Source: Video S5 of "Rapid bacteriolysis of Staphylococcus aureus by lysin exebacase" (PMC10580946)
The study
The authors treat several S. aureus strains with exebacase, a purified enzyme (a lysin) that cuts peptidoglycan in the bacterial cell wall, and follow the bacteria with viable counts, optical density, electron microscopy and light microscopy.

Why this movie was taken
It is the light microscopy view of a vancomycin-resistant strain, CFS-255 (NRS 281), which was also filmed by fluorescence in a separate movie. The bacteria are in phosphate buffer with exebacase at 1 µg/mL (stated as 2 × MIC). Single grey-scale panel, no fluorescent marker shown; the cells look dark with bright halos, as in phase contrast, though the paper says only light microscopy or brightfield. Nikon Eclipse 80i microscope; a 100× oil objective is given for the matching fluorescence movie. About 10 min of treatment is condensed into 7 s (49 frames); the exact frame interval and the moment of enzyme addition are not given. No clock or scale bar is visible. No untreated control is shown.

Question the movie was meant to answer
Does the appearance of individual bacteria change during exposure to exebacase, and if so how, when and in which cells?

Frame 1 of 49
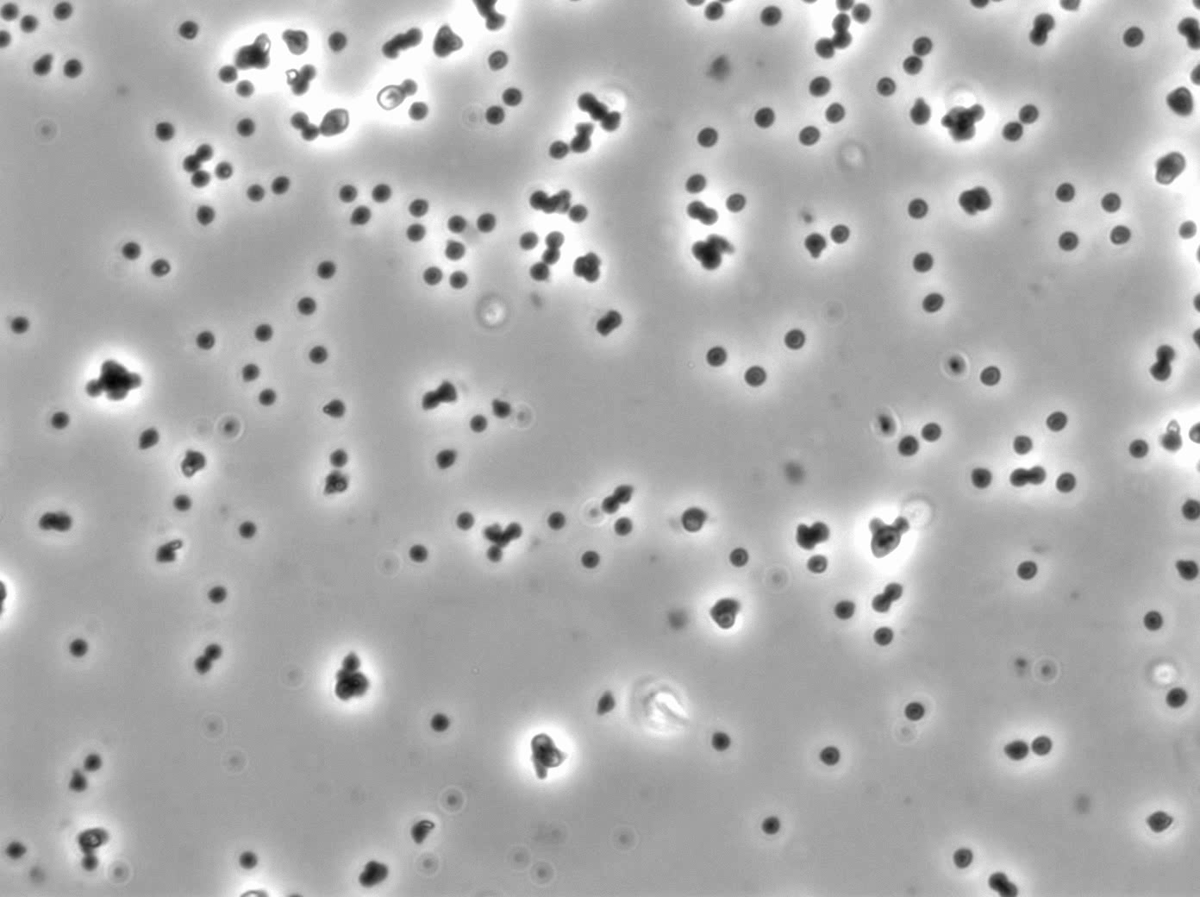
These are *Staphylococcus aureus* cells, each a protein-dense cytoplasm under turgor, held in by a thin membrane and a thick peptidoglycan wall in which glycan strands are cross-linked through pentaglycine bridges. The wall carries the tension that the membrane cannot, and growing cells balance wall synthesis against controlled cutting at the septum, so that daughters separate or stay in pairs and clusters. Exebacase attacks this wall from outside. From other work, its catalytic domain cuts the peptidoglycan while a binding domain anchors it to the wall; vancomycin resistance acts on wall precursors, so it need not protect here. The movie tests whether cutting makes cells bulge, lose their contents or vanish, and whether they do so together.

Most cells are still intact: single cocci, pairs and small clusters are round and phase-dark, meaning they retain dense cytoplasm. A minority already depart from this. Some are pointed or teardrop-shaped, a few clustered cells are enlarged with paler interiors, and a few pale, ring-like bodies have little dense content. These are probably early wall failures, but without an untreated control or a known time of enzyme addition, they could predate treatment. Some faint rings may simply be cells out of focus.

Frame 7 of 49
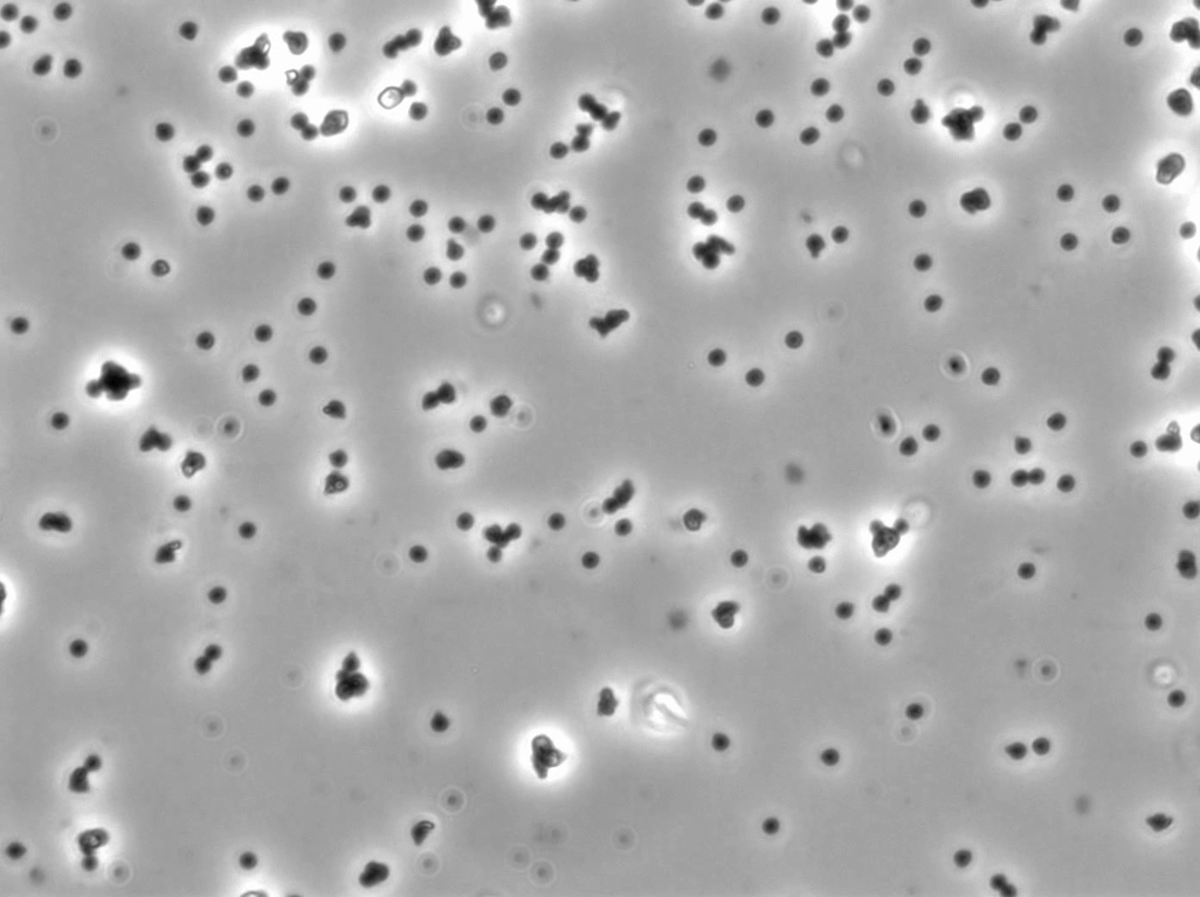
The walls of scattered cells are now giving way at single sites, and their contents are probably being pushed out as lobes. Several cells that began as small teardrops in the middle and lower parts of the field swell into broader, lobed bodies, and one short pair gains an extra lobe at one end. These lobes appear at different moments, probably within about a minute overall if frames are evenly spaced. Most stay phase-dark, so the cytoplasm seems still membrane-bound rather than spilled. Turgor would push membrane through a hole cut by the enzyme; a cell landing from suspension could mimic this in places.

One isolated cell on the left, which already had a small pale spot, becomes a paler ring within a slightly smaller outline. Thinning contents could do this, but so could membrane bulging along the line of sight, so the paling alone does not show emptying. The growth of several teardrops supports the earlier guess that they were early wall failures, although others barely change. Most single cocci remain round and dark; their slight apparent narrowing, clearest on the right, could be focus drift. Failure is therefore local and asynchronous so far.

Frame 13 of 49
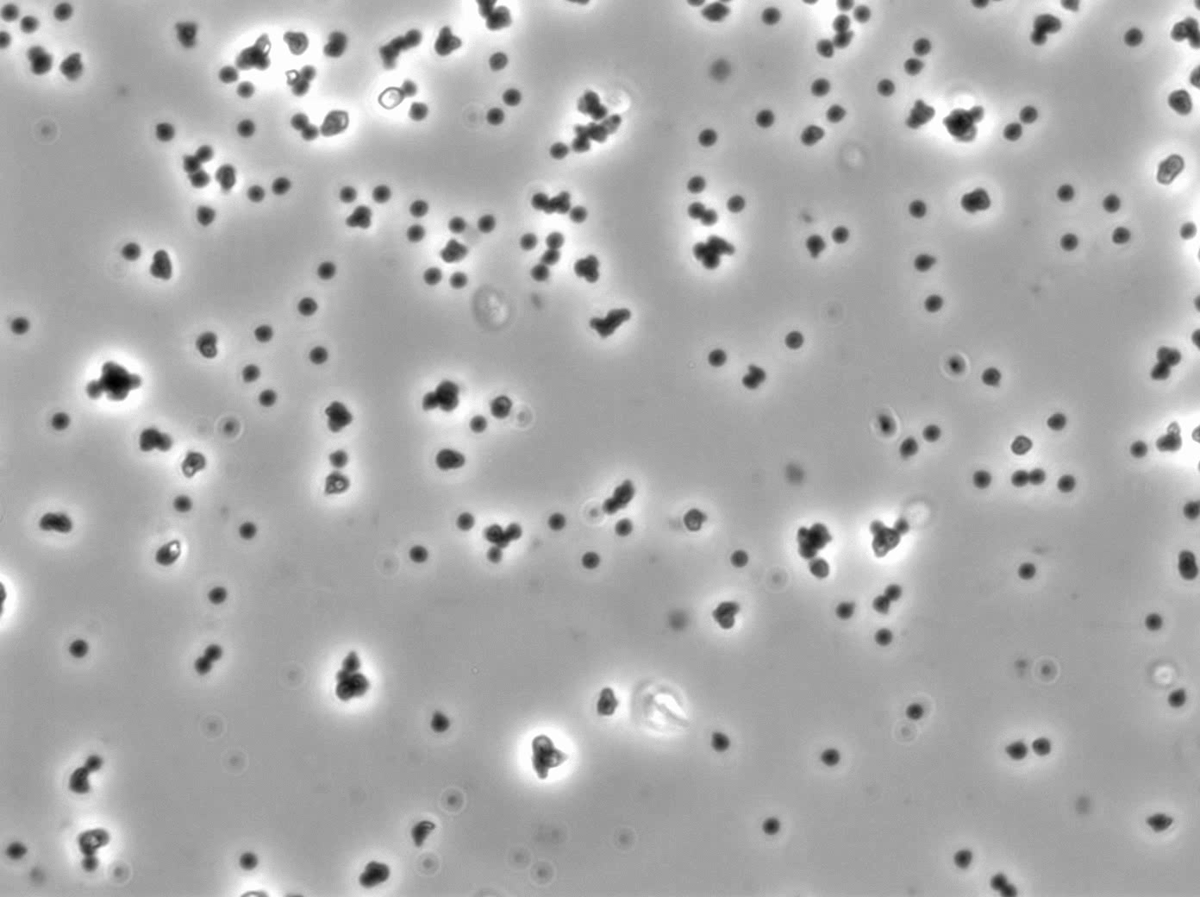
More cells now fail, each in an abrupt step: a round coccus or small teardrop becomes a broader, lobed body between one frame and the next, about 12 s if frames are evenly spaced, then changes far less. This fits slow, unseen wall cutting until one spot can no longer carry turgor, followed by rapid extrusion of membrane and cytoplasm that relieves the pressure. Several round cells failed without a visible teardrop stage, so that stage is either brief or not obligatory. Lobes form where the parent cells already lay, which argues against cells landing from suspension.

The isolated pale-centred cell on the left swells in one step into a dark, lobed body nearly twice its former outline. Cytoplasm already lost could not return so fast, so its pale centre was a stage before rupture, perhaps a bulge along the line of sight, rather than emptying.

Elsewhere, one right-hand coccus becomes pointed, broadens in one step and within about half a minute turns into a pale-centred ring, and a lower-left body brightens inside, probably from diluted or leaking cytoplasm. Many neighbours stay round and dark, perhaps because wall thickness, septal stage or bound enzyme differs between cells.

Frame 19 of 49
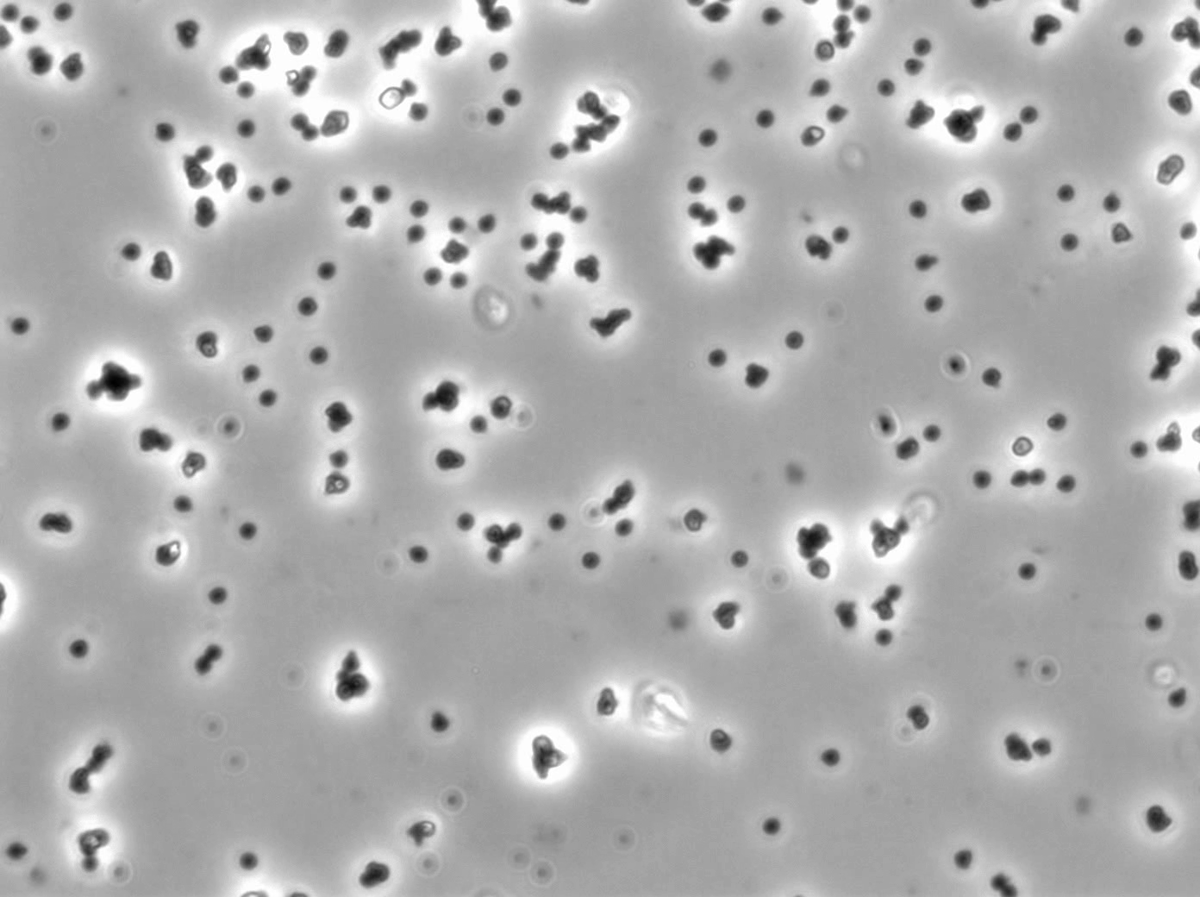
Walls keep failing cell by cell at a steady, scattered pace, and enzyme in the surrounding fluid, shared by neighbours, is unlikely to decide alone who fails first. In the lower-right pair, the coccus that has been pointed since the first frame bursts into a lobed body while its close partner stays compact and dark. The cell with the visible weak point went first, so wall condition, perhaps earlier damage, thickness or septal stage, probably sets part of the timing; chance in where cuts accumulate could do the rest. Several other cells, including a long-pointed coccus near the lower-right corner and a single coccus above that pair, also enlarge abruptly at different moments.

Failed cells take at least two courses. Many put out dark lobes that still hold dense cytoplasm. Others, such as two upper-right cells, gain pale centres, and the right-hand ring already present pales further without adding a lobe, probably as its contents dilute or leak. One cell in a central-right cluster first pales inside, then broadens into a darker lobed body about half a minute later if frames are evenly spaced. Paling can therefore precede extrusion and need not mean emptying. Many cocci still look intact, and failed cells persist as bodies rather than vanishing.

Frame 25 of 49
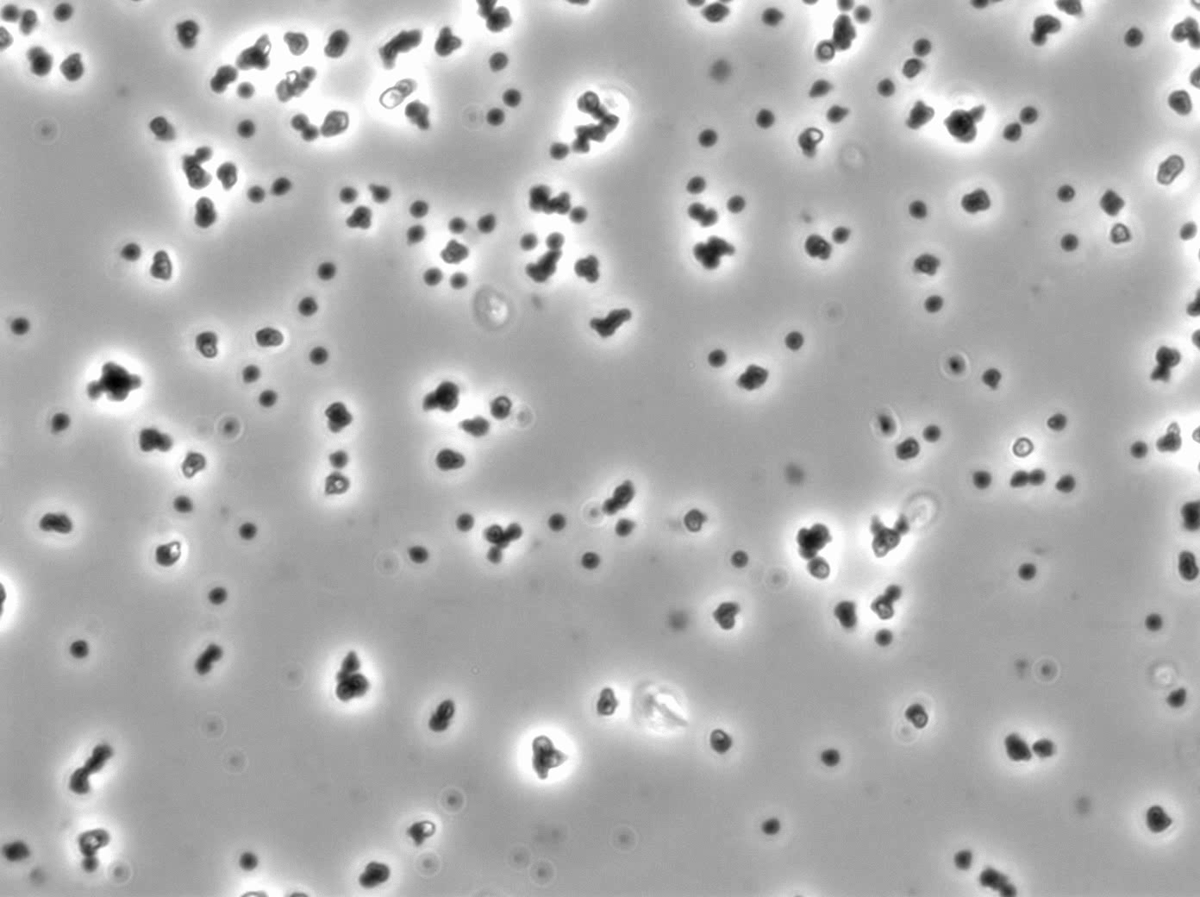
Wall failure continues without visible synchrony, and pointing precedes extrusion in several cells for very different lengths of time. A round coccus beside the dark cluster left of centre becomes slightly pointed, then broadens by the next frame into a spindle extending on two sides. This suggests either two weak sites or one wide break, perhaps at a septum. An isolated coccus in the lower centre, by contrast, had stayed pointed for more than three minutes, if frames are evenly spaced, before it elongates in one step. A weak site can evidently hold for some time. Other cells rupture abruptly, including two on the upper right that enlarge. A small bright-centred cell there also gains a dark lobe, so partial paling does not rule out retained cytoplasm.

Near the upper left, a dark coccus touching an already pale body is replaced by a second pale compartment, probably because it lost its contents quickly; overlap could contribute. Most earlier lobed bodies barely change, consistent with relieved turgor after one extrusion. Many cocci, including several in a loose central group, remain round and dark, so their walls still hold.

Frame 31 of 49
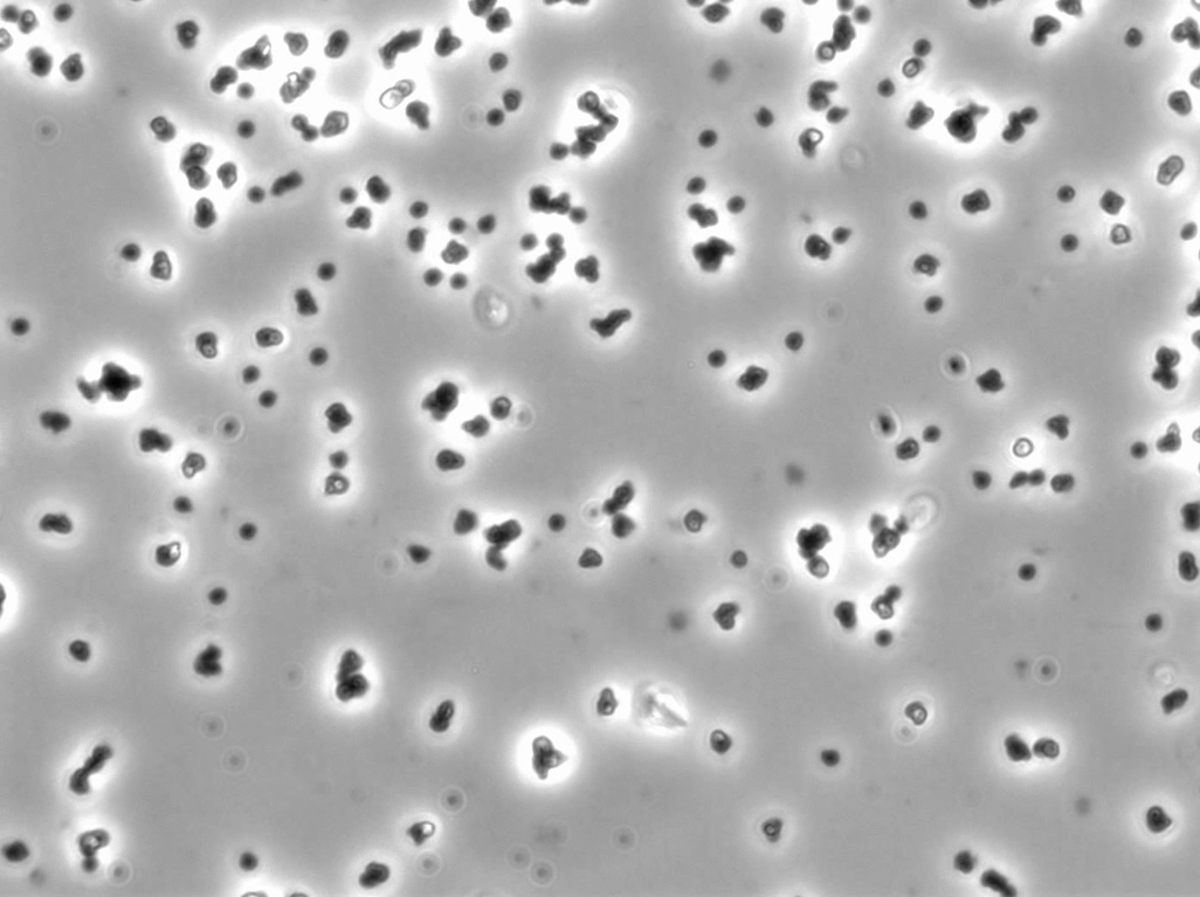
Wall failure now reaches many more cells, well over a dozen in this interval, including cocci that had held until now. In the lower-right pair, the partner that stayed compact when its neighbour burst has now broadened and gained a pale centre, more than two minutes later if frames are evenly spaced. Its survival was thus a delay, not lasting resistance, which fits continued cutting that brings each wall to its breaking point at a different time.

The pointed stage again varies. One slightly pointed coccus left of centre and an isolated far-left coccus both stay pointed for several frames before becoming lobed in one step, while a lower-central coccus is still almost round until it turns three-cornered within a frame. Theory for Gram-positive walls predicts that membrane is held until a hole exceeds about 15–24 nm, then bulges unstably (PMC3565739). Such holes are far too small to see here, so a visible point that lasts is probably still restrained by remaining wall until the gap widens.

Most new lobes stay dark, so cytoplasm is retained at first. One already altered lower-right cell pales to a ring without a new lobe, probably leaking later through damaged membrane. Many single cocci remain round and dark.

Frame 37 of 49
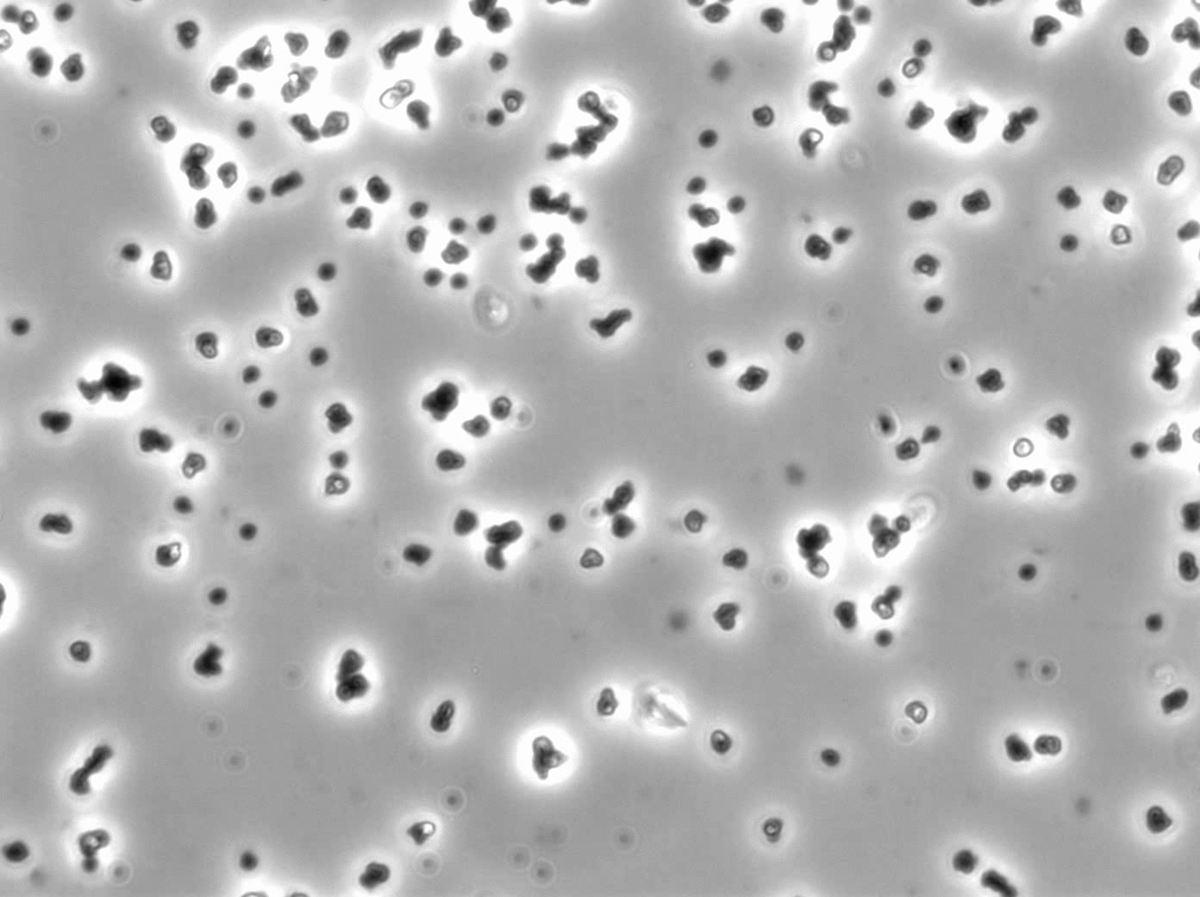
Two processes now overlap: intact walls are still rupturing, while several cells that had already failed are probably losing cytoplasm. On the upper right, a single coccus stretches abruptly into a two-lobed body about halfway through the interval. Farther right, another enlarges only at the end while a round coccus just below it holds, so timing still differs between close neighbours. A coccus in the lower centre also becomes lobed, and one at lower right draws out into a point without yet bursting. Both the farther-right and the lower-central coccus have pale centres just before rupture and become darker as they enlarge, so paling in a still compact cell is not emptying.

Paling after rupture is now more conspicuous. An isolated lower-left cell, a lower-central three-cornered body and the later-failing partner of the lower-right pair gain paler interiors but keep most of their outline. Nearby dark cells do not pale with them, which argues against focus drift. Membrane freed from wall support probably becomes leaky, letting dense contents dilute or escape; this supports the earlier guess of delayed leakage.

Several members of the loose central group and several left-hand cocci remain round and dark.

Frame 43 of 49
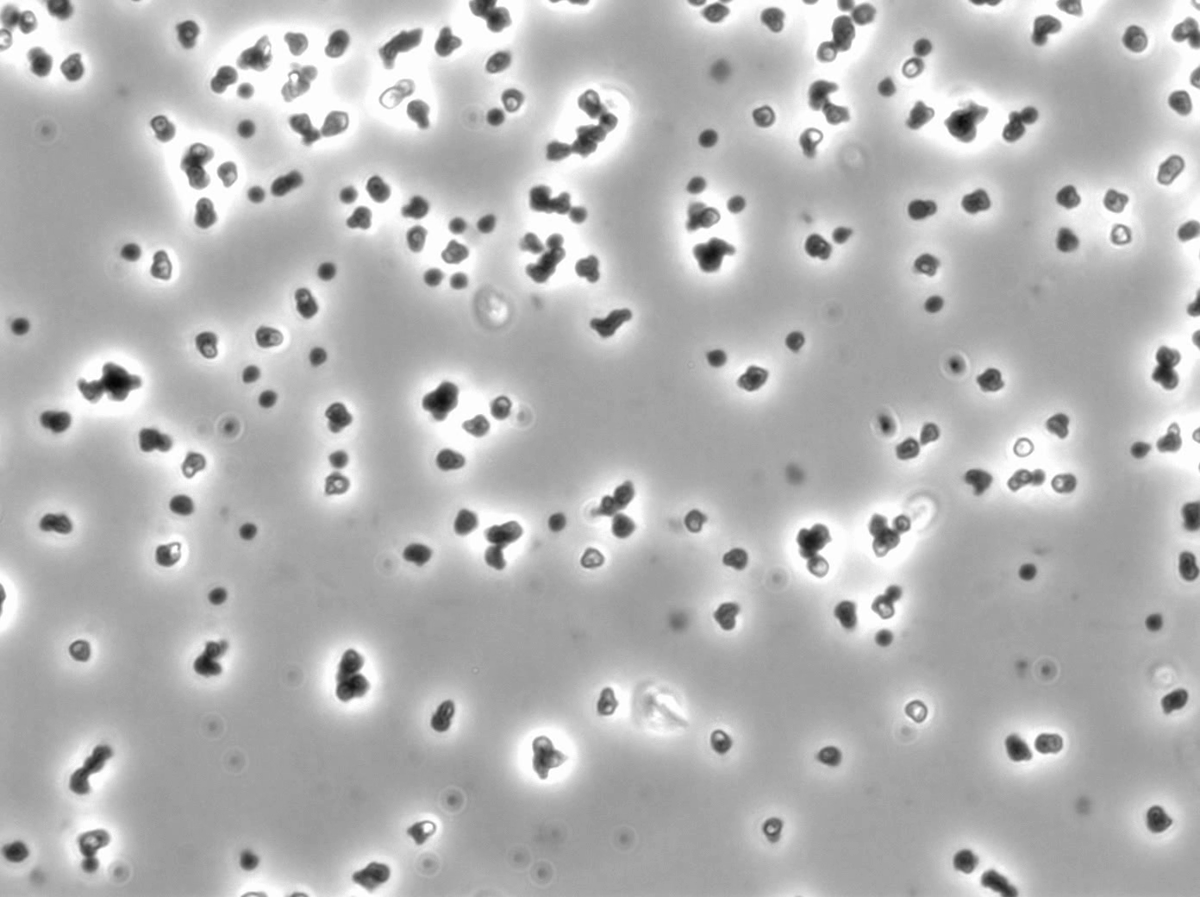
Cell walls are still giving way one at a time, so neighbours that held earlier were delayed rather than spared. The right-hand coccus that stayed round when the cell just above it failed now broadens over two frames, about 40–50 s later if frames are evenly spaced. Further down, a slightly pointed coccus beside the row of pale cells bursts into a broad lobed body in one step. The small partner of a nearby pair instead tapers first, then widens over several frames, perhaps because its wall gap opens more gradually. Several cocci in the upper left and centre also become lobed.

In a dark pair at lower left, whose lower end had already broadened, the upper end puts out new lobes and then develops a ring. Most simply, the second cell of the pair has now broken some two minutes after the first; a second opening in one cell is also possible.

Other failed bodies keep paling: one at the upper right gains a clear centre, and two at lower right become more ring-like, probably through continued leakage. They persist as outlines rather than vanishing, while some scattered cocci remain round and dark.

